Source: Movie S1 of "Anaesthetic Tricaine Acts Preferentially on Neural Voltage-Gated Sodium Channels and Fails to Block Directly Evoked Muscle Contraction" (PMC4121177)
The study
The authors apply external electrical stimulation to zebrafish larvae, 3-3.5 days old, to find out which tissues the fish anaesthetic tricaine acts on.

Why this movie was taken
It compares the responses of wild type larvae, fixe mutants (chrnd sb13/sb13, which lack functional acetylcholine receptors, so muscle cannot receive motor neuron input) and their non-mutant fixe siblings. Fish are in water (control), standard-dose tricaine (0.61 mM) or a fivefold dose. Clips run one after another, each preceded by a title card naming the condition. Views are through a dissecting microscope, with no fluorescent marker; larvae lie in a round well cut in agarose, between two silver electrodes 10 mm apart embedded in the gel. A 0.1 s train of 200 pulses (20 V, 0.5 ms each) is given every 5 s. Videos were recorded at 60 frames per second for 25 s; the movie is sped up about 2.5-fold. No clock or scale bar is stated for the movie.

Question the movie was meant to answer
How, if at all, do larvae of each genotype move in response to electrical pulses, with and without tricaine at each dose?

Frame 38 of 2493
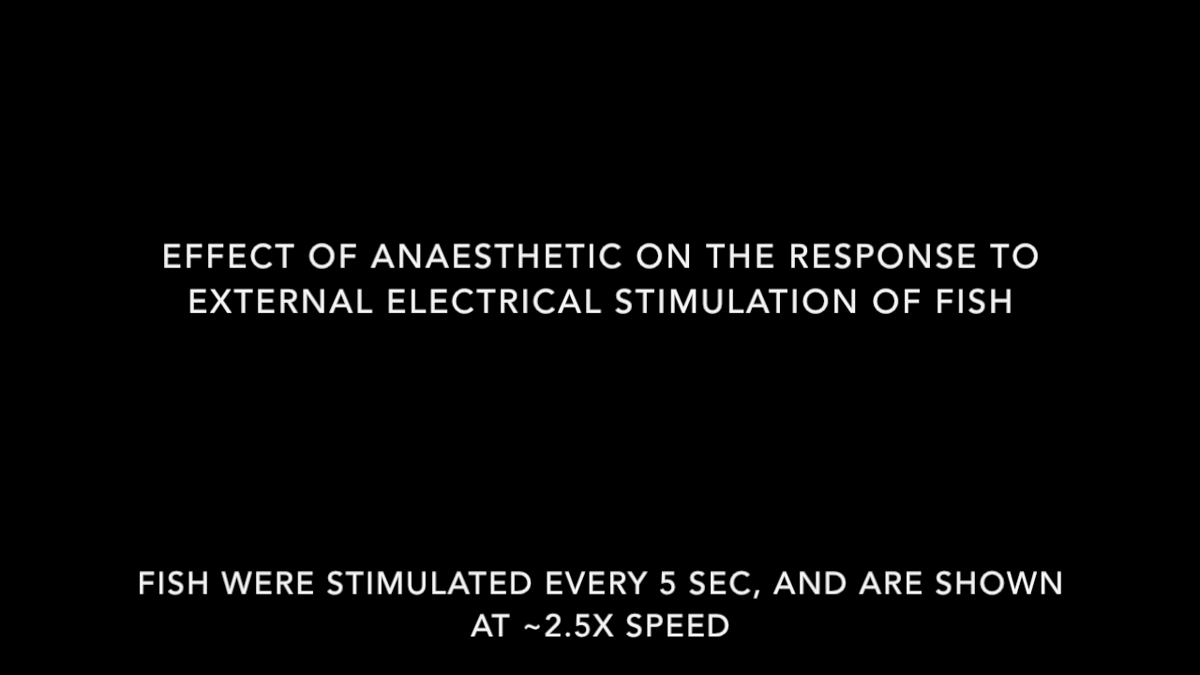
The system is the motor pathway of a 3-3.5-day-old zebrafish larva, in which sensory and central neurons drive spinal motor neurons to release acetylcholine onto the trunk muscle. Acetylcholine receptors there depolarise the fibres, voltage-gated sodium channels support the muscle action potential, and calcium released inside the fibre triggers contraction. Alternating contraction of the left and right trunk muscle normally bends the tail and produces swimming.

An external field could enter this chain at several points, by exciting sensory or central neurons, motor axons, or the muscle membrane itself. Fixe mutants separate these routes: without functional acetylcholine receptors their muscle cannot hear the nerve, so any twitch locked to the pulses would point to direct excitation of muscle. Tricaine is known from other work to block voltage-gated sodium channels, which both neurons and muscle fibres use. If it acts only on nerves, mutant muscle should still twitch in the drug; if it also reaches muscle, that twitch should weaken or vanish, perhaps only at the higher dose.

No larva is in view yet, only the title card, which gives a stimulus every 5 s and playback at about 2.5 times speed, so pulses should recur roughly every 2 s of viewing. The frame says nothing yet about any response.

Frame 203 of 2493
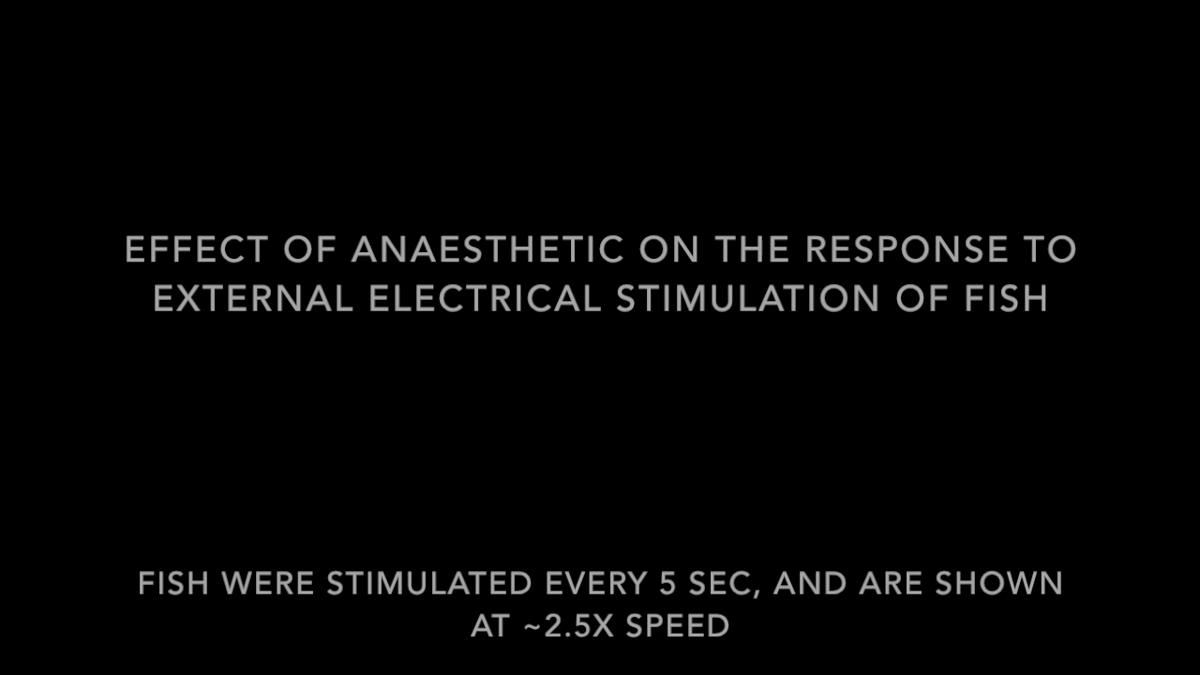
No larva has appeared yet: the opening title is only fading out, so this interval carries no evidence about nerve or muscle, and the earlier predictions stand untested.

When the first clip starts, the most useful thing to watch will be the form of any movement as well as its presence. A bend that comes with each pulse and stops with it would suggest a contraction driven directly by the field, through motor axons or muscle membrane. Alternating tail beats that outlast the 0.1 s train would instead require spinal circuits to keep firing after the stimulus ends, with transmission across the neuromuscular junction. At 2.5 times speed each train lasts only about 0.04 s of viewing, so a brief twitch could fall within two or three frames, and a single still larva would not prove a failure to respond.

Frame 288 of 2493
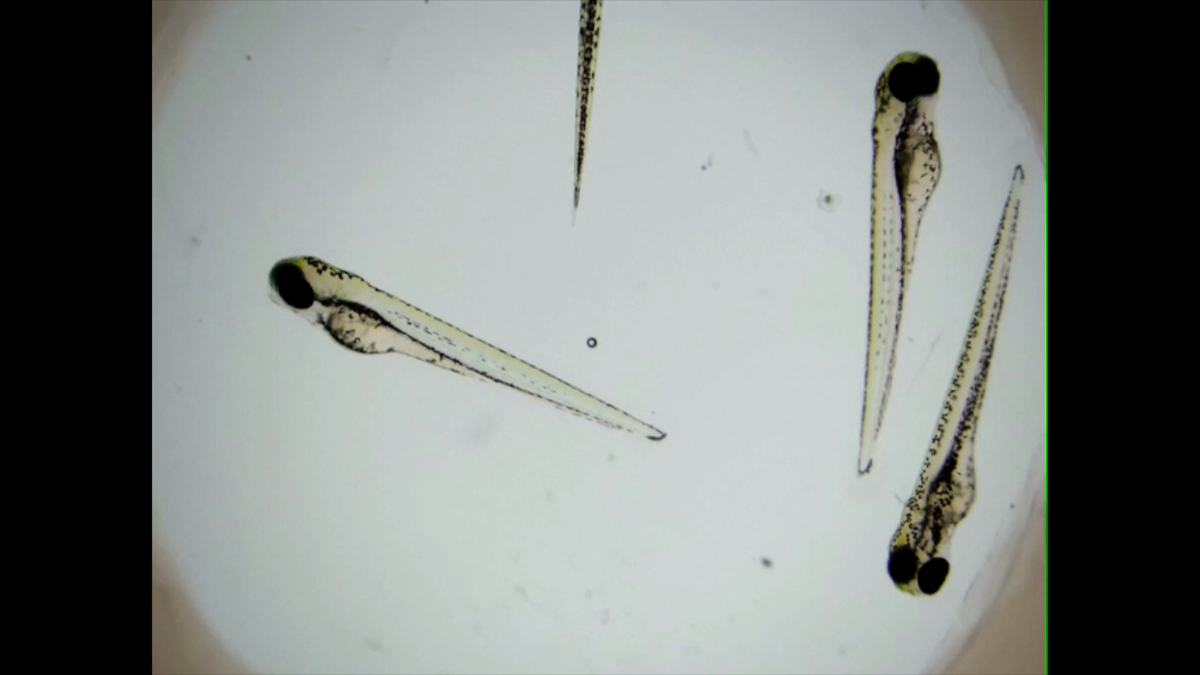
The fixe siblings are at rest, with trunk muscle relaxed or balanced on both sides: three larvae lie whole and straight, and only the tail of a fourth is in view. Siblings keep functional acetylcholine receptors, so both the nerve route and the direct muscle route are open to the field. They serve as the reference for the mutants, but their movement alone cannot say which tissue was excited.

Two larvae lie on their sides and a third shows both eyes. At this age that need not mean paralysis, because the swim bladder is usually not yet inflated and larvae commonly rest on the bottom; the remaining yolk fits this stage. The title names only the genotype, so the bath, water or tricaine, is not yet clear. The larvae point in different directions, which could matter because excitation by a field depends on how axons and fibres lie relative to it. A single still view shows posture, not a response.

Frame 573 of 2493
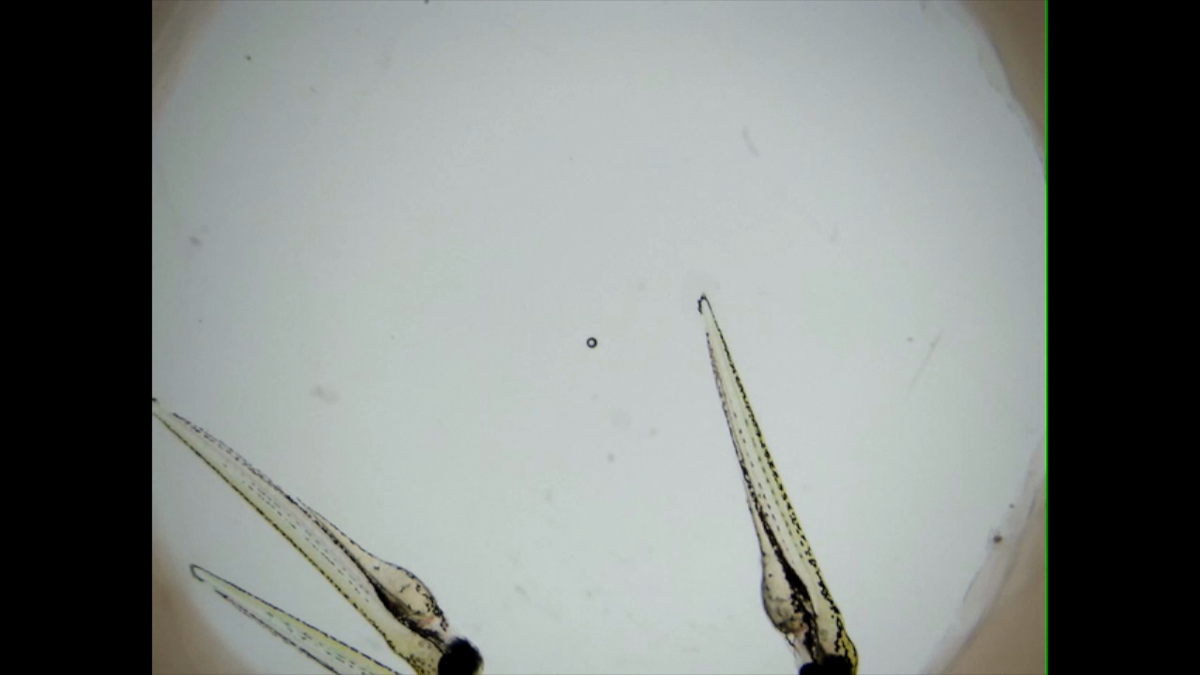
The siblings' motor pathway answers each electrical train with a burst of swimming. The larvae lie still at first, then dart to new places and headings in four separate bursts, beginning near frames 351, 411, 471 and 536. The spacing of about 60 frames is what one train every 5 s should give, so this is stimulus-evoked escape rather than spontaneous swimming.

The trunk muscle works in alternation: bodies are caught bent, in a C or an S curve, during the first and last bursts, and larvae cover a body length or more, some turning up steeply tilted and out of focus as they leave the bottom. One larva is still strongly curved at least five frames, about 0.4 s, after the first burst began, well beyond the 0.1 s train. Spinal circuits therefore probably keep firing after the field has gone, with acetylcholine receptors relaying each command to muscle. Between bursts the larvae rest or drift slowly. Such mobility makes plain water likely. It does not show whether the field first excited sensory neurons, central neurons, motor axons or muscle.

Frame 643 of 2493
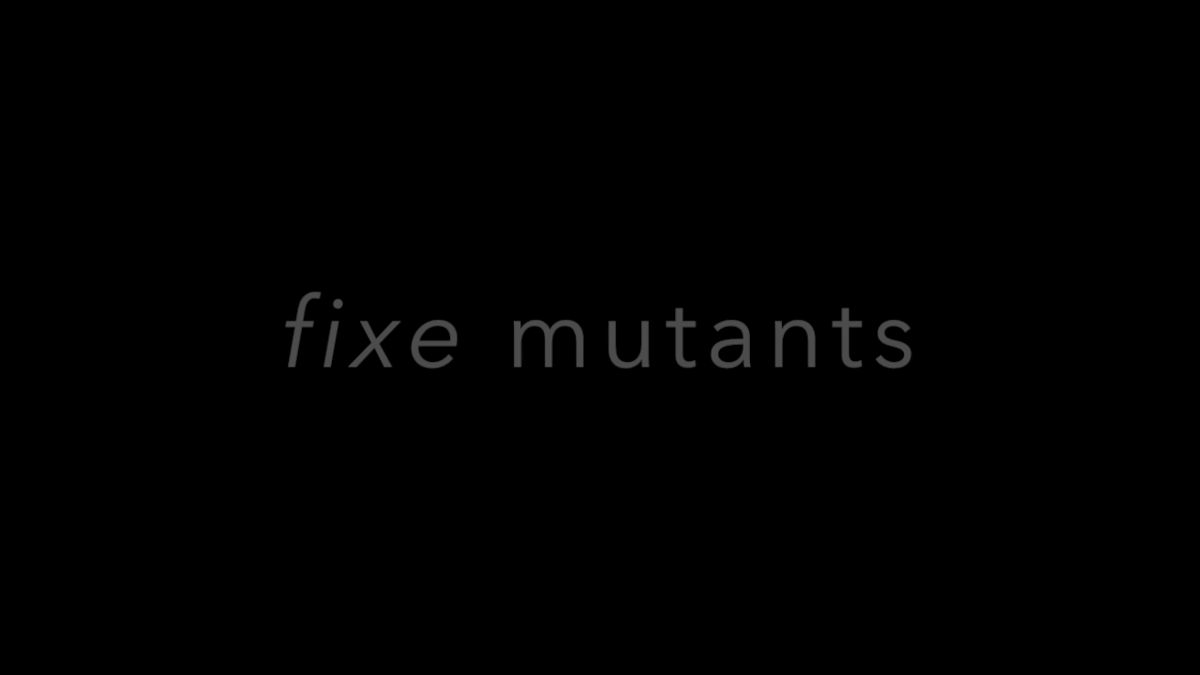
No larva is visible now: the sibling clip has ended and the card announces fixe mutants, so nothing yet shows how mutant muscle behaves. The genotype changes the test at one step. The delta subunit that chrnd encodes is part of the muscle acetylcholine receptor, and without working receptors motor neurons may still fire and release acetylcholine, but the fibre membrane should not depolarise in reply.

The siblings' swimming sets the contrast. Mutants should not travel or move spontaneously between pulses, because spinal rhythms cannot reach the muscle. If the field excites fibres directly, the trunk should instead twitch briefly with each pulse and relax, probably with little displacement, since nothing would coordinate left and right sides in alternation. Complete stillness would favour a nerve-dependent route in siblings, though muscle that has never received nerve input might also be less excitable. The card does not name the bath, so water remains an inference.

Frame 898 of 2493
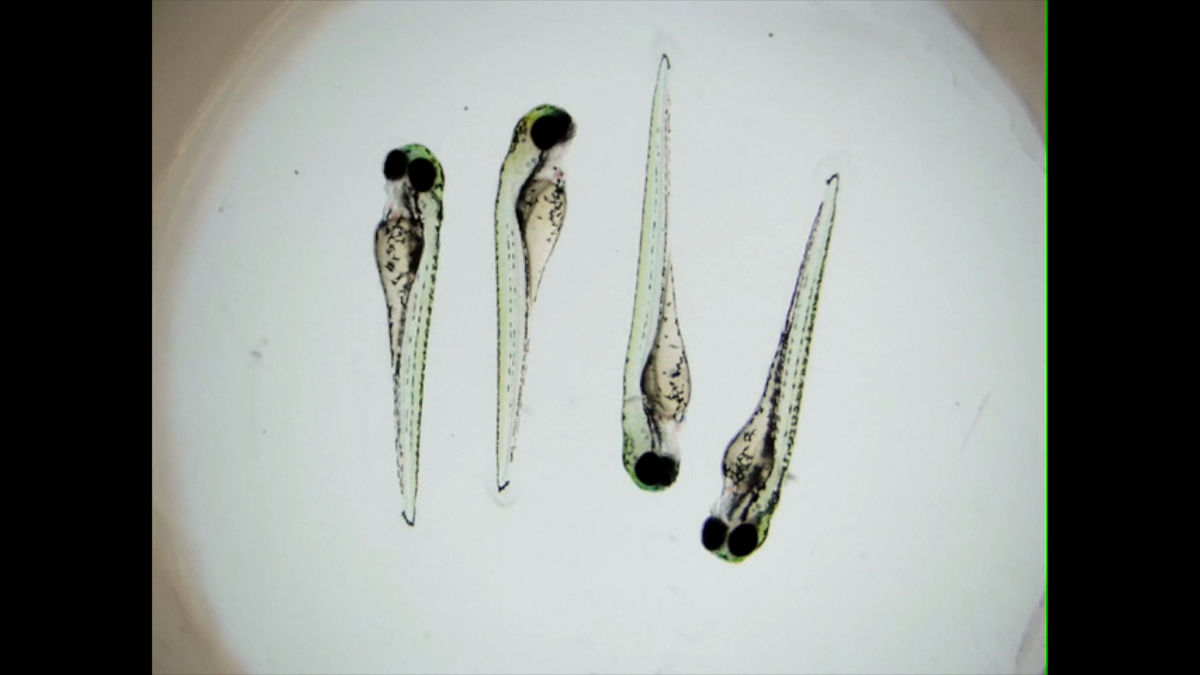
The trunk muscle of the fixe mutants contracts with each electrical train, although without working acetylcholine receptors it cannot hear its motor neurons. Four twitches come near frames 701, 761, 823 and 888, about 60 frames apart, and between them the larvae lie still. The field must therefore be exciting the muscle fibres themselves, most simply by depolarising their membrane.

Each twitch bows the trunk toward the back by roughly 3-5% of body length, holds for some 5 to 10 frames (under a second of real time) and largely relaxes, with the tail creeping back over the next tens of frames. Both sides probably shorten together, with dorsal fibres winning. The larvae take turns: the two with heads pointing one way bow at the first and third trains, the two reversed ones at the second and fourth, probably because the field's polarity alternates and fibres respond best to one direction along the body.

The mutants never swim. All four keep their places and headings, whereas the siblings scattered, so travel depended on transmission from nerve to muscle while contraction itself did not.

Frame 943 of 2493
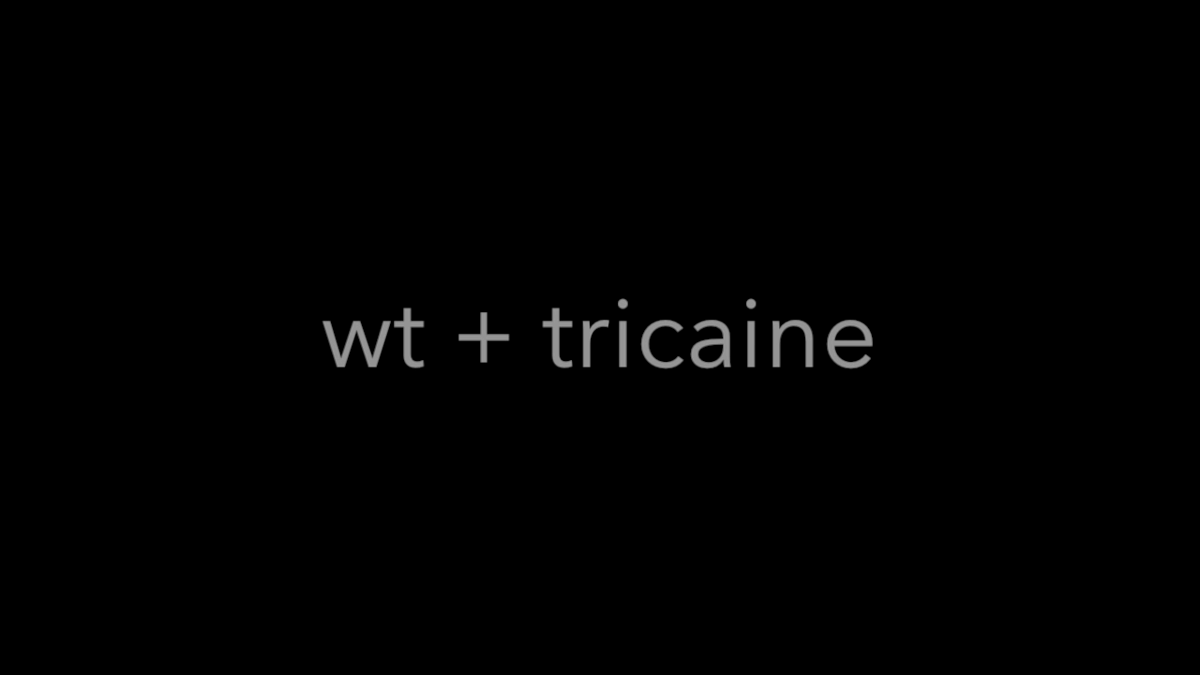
The fixe mutants finish relaxing from their last twitch: tails that were displaced by about 2% of body length creep back to their resting lines, and nothing else moves before the clip ends. This slow return looks passive, since heads and headings stay fixed and no new bend appears. The stretch is shorter than one pulse interval, so it shows an absence of spontaneous movement between trains, as expected when muscle cannot receive motor commands.

The card now announces wild type larvae in tricaine, presumably the standard dose. Because the drug is named only here, the earlier clips were very likely in water. The block now moves upstream: acetylcholine receptors are intact, but sodium channels in neurons, and perhaps in muscle, should be inhibited. Loss of travel would fit silenced neural circuits. A brief pulse-locked twitch could then come from directly excited muscle, as in the mutants, or from motor axons that escaped the block, whereas no twitch at all would suggest that the drug also makes muscle inexcitable. No treated larva is visible yet.

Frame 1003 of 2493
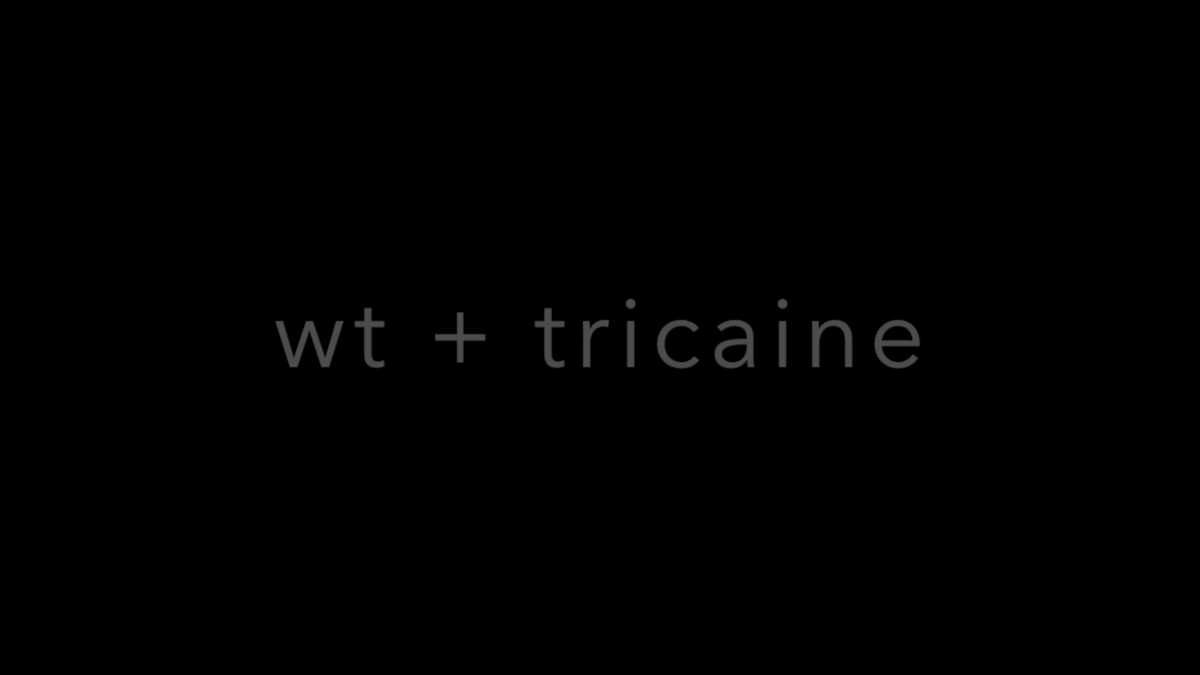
No treated larva has appeared yet: only the title card for wild type in tricaine is shown, now fading, so this interval adds no evidence about nerve or muscle.

The mutant clip sets how the next one can be read. Muscle driven directly by the field gave a brief bow toward the back with each train and no travel. If tricaine silences neurons and spares muscle, treated wild type should behave like mutants: twitch with each train but not swim. If it also makes muscle inexcitable, the twitch should vanish too. The fairest comparison will be fixe mutants in the same drug, where the nerve route is already closed. In Xenopus tadpoles tricaine reversibly blocks both sensory and motor nerve activity (PMC4077833). Local anaesthetics such as lidocaine block sodium channels more strongly in rapidly driven cells (PMC4465899), so if tricaine does the same, a train of 200 pulses in 0.1 s could deepen its own block and make a twitch fade.

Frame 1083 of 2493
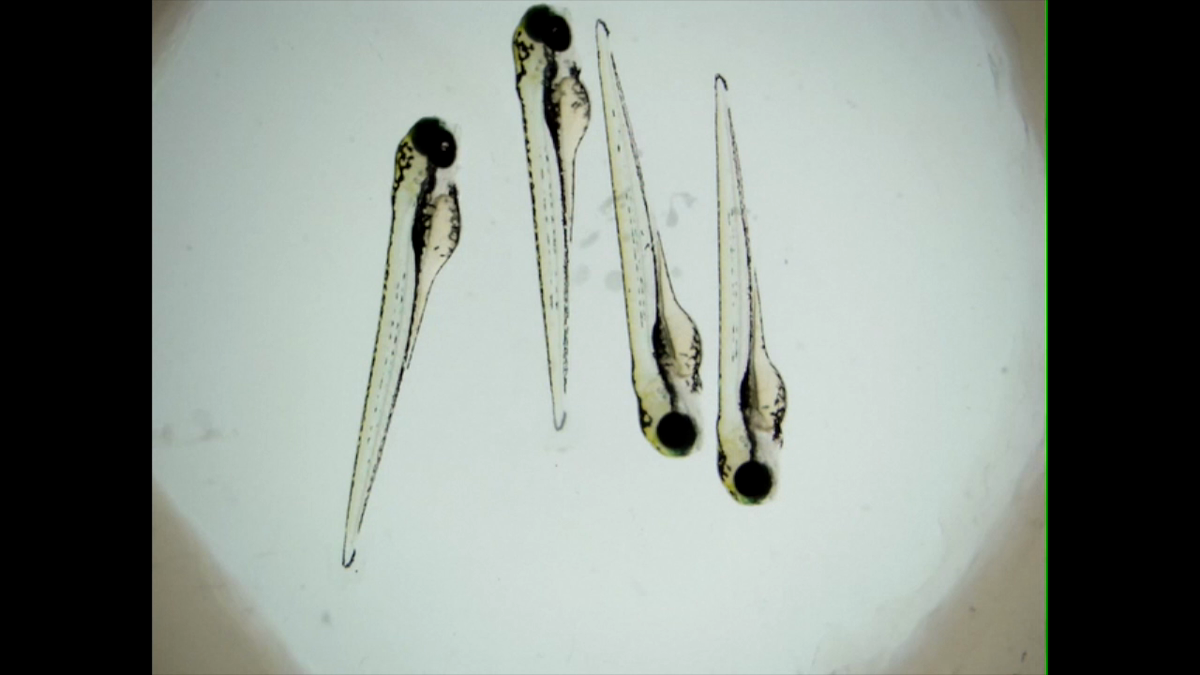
The trunk muscle of all four wild type larvae contracts while they are in tricaine, so the drug at this dose has not made muscle inexcitable. The larvae lie still, then all four bow together and are nearly straight again about a dozen frames later, staying still afterwards; two frames that briefly show the earlier posture again are out of order, not a second twitch. The shared timing points to the electrical train as the trigger, and the quick return suggests that contraction ended soon after it, with no continuing spinal rhythm.

The larvae lie mostly on their sides, so a left or right bend would largely point out of view. The visible arch, toward the back, probably reflects both sides contracting together, as a field acting directly on fibres might produce. None swims; the twitch only lifts, rolls or swings bodies to new resting angles. The bend is like that of the fixe mutants, whose muscle had no nerve input, so direct excitation is the simpler explanation here too. Excitation through motor axons that escaped the block remains possible, because these larvae have functional acetylcholine receptors.

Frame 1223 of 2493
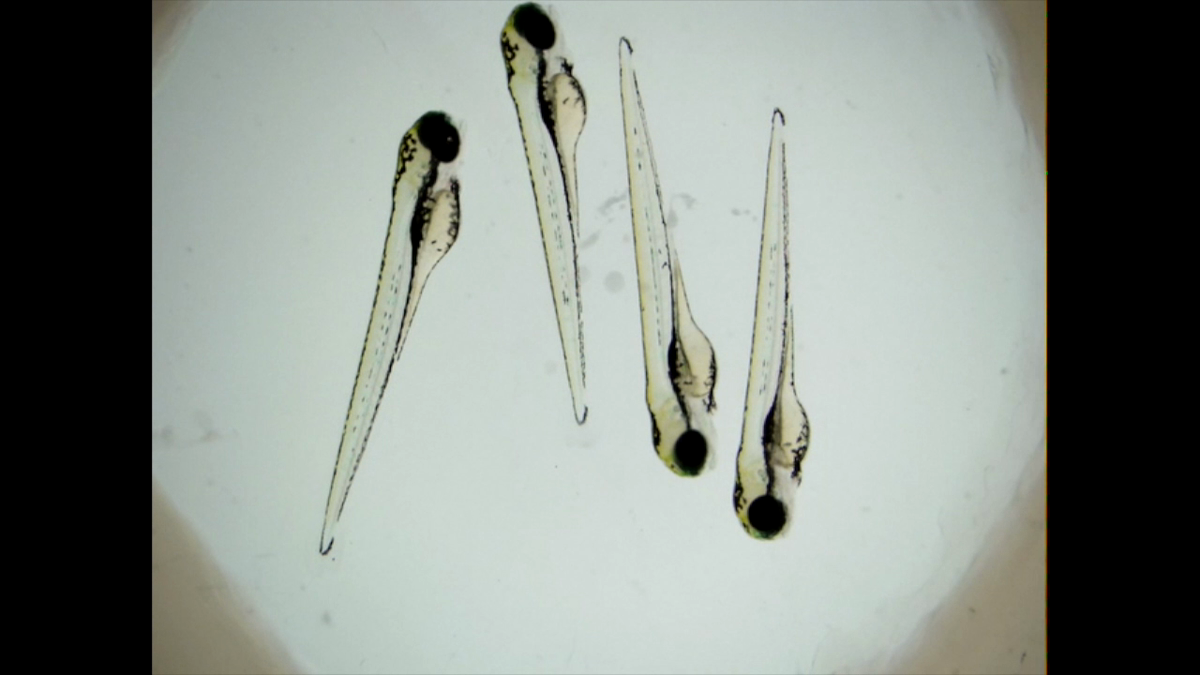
The trunk muscle of the tricaine-treated wild type larvae contracts at two more trains, so repeated stimulation has not exhausted it or deepened the block to failure. Near frame 1101 all four arch toward the back, two of them being thrown upward and rolled until both eyes show before settling back toward their sides. About 65 frames later, when the next train is due, those two, which lie with heads reversed, arch clearly again, while of the others one is lifted and rolled and the second only swings its tail. The bows reach roughly 3-5% of body length in the larvae that stay on their sides, and between trains all four are still.

The larvae change resting angle but stay within a fraction of a body length, so contraction is not organised into the alternating tail beats that carried the siblings away. Probably tricaine silences the sensory and spinal circuits while the field still excites muscle, directly or through surviving motor axons. The slow return looks passive, by gravity and water, since no tail beats accompany it. Only the mutants in tricaine can exclude the axonal route.

